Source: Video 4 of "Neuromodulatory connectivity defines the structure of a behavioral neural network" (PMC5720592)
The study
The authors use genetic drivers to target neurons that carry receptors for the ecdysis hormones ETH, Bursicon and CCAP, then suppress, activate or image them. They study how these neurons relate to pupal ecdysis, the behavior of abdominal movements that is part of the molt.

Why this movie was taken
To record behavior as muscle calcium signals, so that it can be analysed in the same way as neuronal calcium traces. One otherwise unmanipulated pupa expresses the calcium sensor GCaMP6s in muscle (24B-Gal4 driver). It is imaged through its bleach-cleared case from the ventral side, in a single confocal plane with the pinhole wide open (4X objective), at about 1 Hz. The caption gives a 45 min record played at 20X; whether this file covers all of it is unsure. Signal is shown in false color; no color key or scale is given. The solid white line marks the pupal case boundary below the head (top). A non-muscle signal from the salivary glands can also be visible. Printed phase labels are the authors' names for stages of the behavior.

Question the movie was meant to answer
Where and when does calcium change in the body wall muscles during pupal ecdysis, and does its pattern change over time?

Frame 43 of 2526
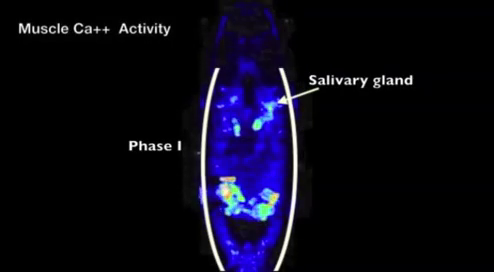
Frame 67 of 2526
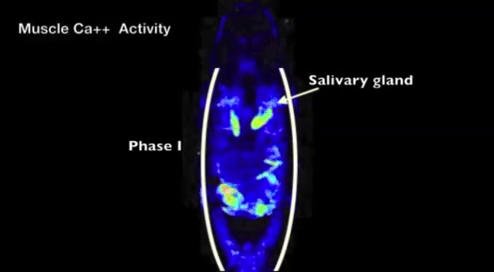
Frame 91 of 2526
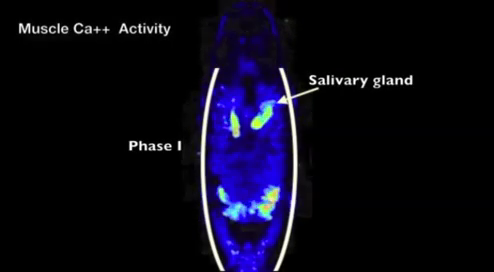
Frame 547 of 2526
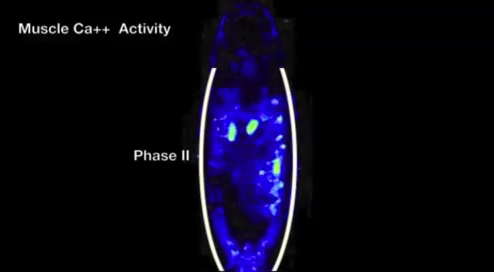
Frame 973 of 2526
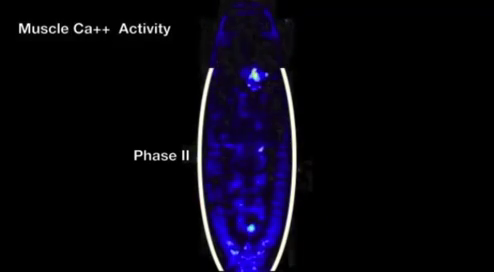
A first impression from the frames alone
Fibers on both anterior flanks are lit while the rear is nearly silent, in the eversion window. Seen: at 577 small fibers are lit on both flanks of the anterior body, with more along the labelled-gland flank, while the posterior abdomen is almost dark. This differs from the one-flank column at 547 and from the shared rear charge of Phase I. Inference: eversion may coincide with bilateral stiffening or squeezing of the anterior body rather than with a simple one-sided swing. The notes describe contralateral fibers only as a brace accompanying later columns. The event could also be overlap of two consecutive swings blurred by GCaMP decay.

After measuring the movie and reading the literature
Both-flank glow is probably a swing handover
Around the time a fly pupa pushes its head out, muscle on both sides of the front body is briefly lit in this one animal, and the timing fits one fast sideways swing ending as the next begins better than a special two-sided squeeze.

The tests that would settle this could not be run: every frame, simultaneous brightfield, several animals and silencing of anterior motor neurons. The finding is one event in one animal, on two stored frames.

During pupal ecdysis the fly pupa swings its abdomen from side to side and, early in that phase, pushes its head out. The first reader saw both anterior flanks lit with a dark rear and suggested a two-sided squeeze.

The frame is real. At 576 the anterior lateral strips hold 190 and 171 lit pixels and the rear none. It is also unusual: it is the only balanced frame of 74 in that strip, although static light probably inflates the right side. It does not last to 596, because the left rear is relit by 581.

Its surroundings point to a handover. A left swing climbs from the rear at 551 to the front at 561-566 and fades there until 581. A weak right signal starts behind at 571 and reaches mid-body at 576. Left takes over at 581, right at 591, left at 601. Side changes are only 10 frames apart from 571 to 611 and stretch to 25-35 later, so old and new swings should overlap most here. Rear activity peaks first in 9 of 10 swings up to 671, though in 12 of 19 overall. Left and right are anti-correlated across the window (-0.50), while the same measure finds shared activity in Phase III (+0.40).

Three results cut against me. Equally fast handovers at 581-611 do not light both anterior strips. The right swing is nearly absent at the rear (9 px). Head tissue may begin to rearrange at 571-576, so the event could coincide with the onset of eversion, even though tissue is furthest forward later, at 586-591, when activity is one-sided.

In brightfield Video 1 the mouth hooks are displaced during a one-sided indentation with alternation intact. In the Video 8 control, by eye, one flank is grooved in front while the other is grooved behind.

The source paper plots alternating sides with crowded early cycles (Fig 5E). PMC8331185 reports rapid unilateral early swings that slow after eversion, then a Brace, and assigns eversion pressure to swings plus isometric contraction. What remains is a possible brief joint anterior contraction, or early Brace, at eversion onset, at about 12%. The cause of the light, decay or held contraction, is untested.

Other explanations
1. Bilateral anterior squeeze that drives eversion, about 10%. For: 576 is the only balanced anterior frame of 74, and head tissue may start to move then. Against: fading by 581; activity is one-sided at 586-591 when head tissue is furthest forward (565/142, then 111/527); eversion in Video 1 falls on a one-sided indentation. Decisive tests (every frame, simultaneous brightfield, silencing anterior motor neurons, more animals) cannot be run here.
2. Early contralateral Brace, alone or added to the handover, about 10%. For: small transverse dashes opposite the swing at 581-606. Against: the left patch continues from the left swing; the Brace is reported after eversion.
3. Display, gland or compression artefact as the whole cause, about 5%. It contributes (static light in the right strip), but the left patch and the right mid-body rise (2 to 91 px in y150-180) are real changes.

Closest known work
PMC8331185 (opened in passages), nearest: muscle-resolved calcium imaging of the same behaviour. Same: unilateral rear-to-front swings, rapid at first and slower after head eversion, then a contralateral lateral-muscle Brace; anterior pressure for eversion from swings plus isometric contraction; it remarks that bilateral compression might evert the head more efficiently but the unilateral swing also extrudes tracheal linings. Differs / left as new: in the passages read it describes no moment with both anterior flanks lit just before eversion is complete. That moment is one event in one animal.
PMC4581697 (opened in passages): eversion about 1-2 min after swinging starts; no muscle calcium.
PMC5720592 (source, opened): alternating Phase II muscle calcium.
PMC8716061: listing only, not opened.

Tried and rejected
Intermediate frames are not stored. Bands at y110-150 are contaminated by glands. My first draft said that similar balanced frames recur at other handovers: true for the whole flank with glands (8 frames) and for y150-225 (571, 621, 746, 796), but not for the anterior lateral strip (only 576), so the claim was narrowed and its probability lowered. The head-edge measure is weak: y42-44 also occurs at 526-536. Video 1 zero-lag left-right correlation was -0.06, so the alternation there rests on peak order. Later swings are not always rear-first (2 of 19 reversed, 5 ties). Coarse sampling of Video 8 was indecisive and was redone. A search on eversion mechanics found nothing closer.

